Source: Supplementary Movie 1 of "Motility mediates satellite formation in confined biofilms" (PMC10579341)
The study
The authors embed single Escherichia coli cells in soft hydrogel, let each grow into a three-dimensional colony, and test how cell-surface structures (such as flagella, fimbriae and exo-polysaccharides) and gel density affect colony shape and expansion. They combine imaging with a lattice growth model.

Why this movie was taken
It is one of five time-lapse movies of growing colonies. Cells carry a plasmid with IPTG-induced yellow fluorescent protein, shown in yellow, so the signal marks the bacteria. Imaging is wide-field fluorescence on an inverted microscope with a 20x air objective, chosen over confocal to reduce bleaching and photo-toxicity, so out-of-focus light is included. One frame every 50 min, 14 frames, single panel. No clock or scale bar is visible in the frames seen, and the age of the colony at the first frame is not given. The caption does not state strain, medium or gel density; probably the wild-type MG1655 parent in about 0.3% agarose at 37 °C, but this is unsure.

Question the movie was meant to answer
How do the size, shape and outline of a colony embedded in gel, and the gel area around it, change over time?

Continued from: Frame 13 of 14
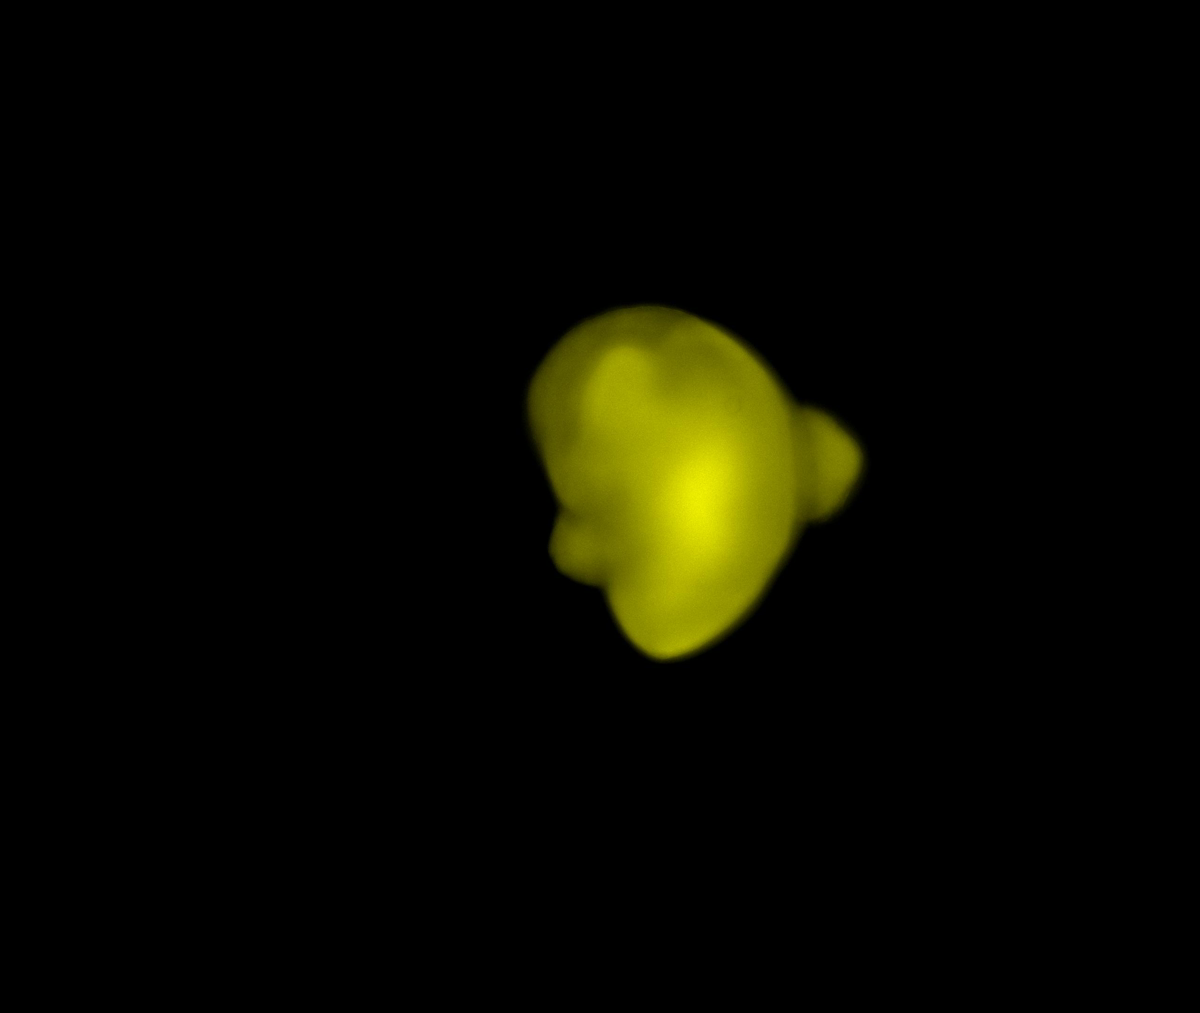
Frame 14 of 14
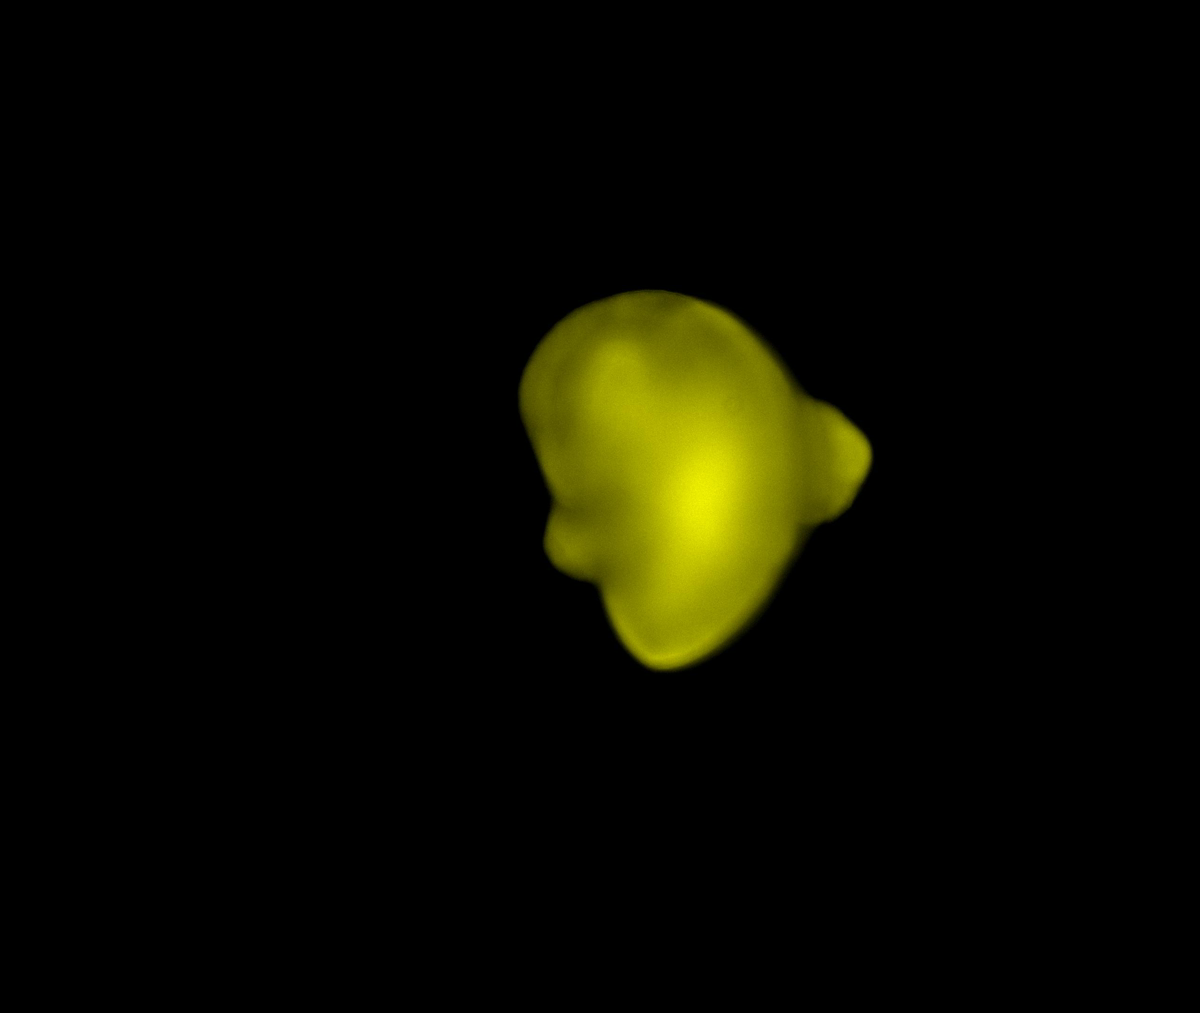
The clone ends the movie still expanding: its long axis grew about 7% in 50 minutes, matching the recent pace, so neither nutrient shortage nor gel resistance has visibly stopped the growing rim. The upper edge advanced most, but the opposite lobe's notches shifted the same way by about half as much, so drift may account for that difference.

The breakout roughly keeps pace with the main body. Measured at its brighter edge, its tip moved out about as far as in earlier steps, and its attachment widened by roughly a tenth, as expected when two fronts of similar speed grow side by side. The notches beside it have moved outward but remain. The opposite lobe also keeps its notches, so the early sites of gel yielding still shape the outline.

YFP has strengthened in crescents at the lower tip and breakout tip, both of which were already faintly marked 50 minutes ago. These may be denser or better-oxygenated layers, since proteins of this family need oxygen to mature and fail to fluoresce in oxygen-starved *E. coli* biofilm (PMC6037777), but the sharper edges and blurred upper knob make a focus change at least as likely. Rim-concentrated division therefore remains an inference from the steady front.

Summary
Each *E. coli* division pushes on neighbouring cells and the surrounding gel, so colony shape reflects a balance of growth, cohesion and gel resistance. At 0 min the clone was compact and nearly round. By 200 min it had more than doubled in width, and a patch of cells had appeared beyond a blunt corner, probably squeezed through a gel crack, while a spur emerged on the opposite flank. By 400 min the patch was broadly joined to the main body, and the spur was a lobe bounded by clefts. From 400 to 650 min all of these grew as one connected mass, and the breakout's attachment nearly doubled in width while the notches beside it moved outward. The main body ended more than five times longer and over four times wider. Its long axis gained nearly the same length per step throughout. Other *E. coli* colonies in gel also expand linearly, which has been read as growth of the outer cell layers (PMC10958774), although this movie shows neither nutrients nor individual divisions. If depth kept pace, volume rose roughly 100-fold, or between six and seven doublings in 650 min, with about two of them in the first 100 min.

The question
The movie answers this partly. Size is clear: projected area rises about 25-fold between frames 1 and 14, with no visible halt. Shape is also clear: a near-circle (frame 1) becomes an elongated, lobed body, about 1.35 times longer than wide without its breakout. The outline gains a corner, a separate-looking patch and a spur by frame 5. The patch merges by frame 9, while the opposite clefts persist to frame 14. The surrounding gel loses area to the colony but shows no detectable isolated cells or satellites beyond the breakout, although the display cuts off very dim signal. Fine roughness, depth and gel deformation remain unresolved because wide-field blurs depth and the gel is unlabelled. One colony cannot show which surface structures or gel density matter.

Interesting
1. The breakout appeared within 50 min, too fast for a few cells dividing. Three of the four companion colonies also show a small, separate-looking patch that later merges with the main body, so local escape recurs. Growth pressure may fracture gel and inject cells; swimming into a fluid gap is an alternative. Confidence in a crack is moderate. Embedded beads would reveal gel opening, and a non-flagellated mutant would test swimming.

2. The long axis lengthened almost linearly, while width gain slowed after 200 min. Division may be confined to a rim, with gel yielding more easily along one direction. I am fairly confident of the growth pattern, less so of its cause: on agar surfaces, linear spread of *E. coli* colonies has been attributed to mechanics rather than nutrient limits (PMC12106844). A growth-rate reporter with 3D imaging, plus bead tracking, would test both parts.

3. YFP formed bright crescents at the breakout tip from about 500–550 min and at the lower tip by 600 min, strongest at 650 min. Two companion colonies develop clearer bright rims as they grow, so a real rim effect is plausible: oxygen-rich rims could mature more YFP, as oxygen limits GFP in *E. coli* biofilms (PMC6037777), or cells there could be denser. Confidence is low for this colony, because its crescents are strongest when its edge is sharpest, so focus could produce them. Light-sheet imaging with an oxygen-independent fluorescent marker could separate these explanations.

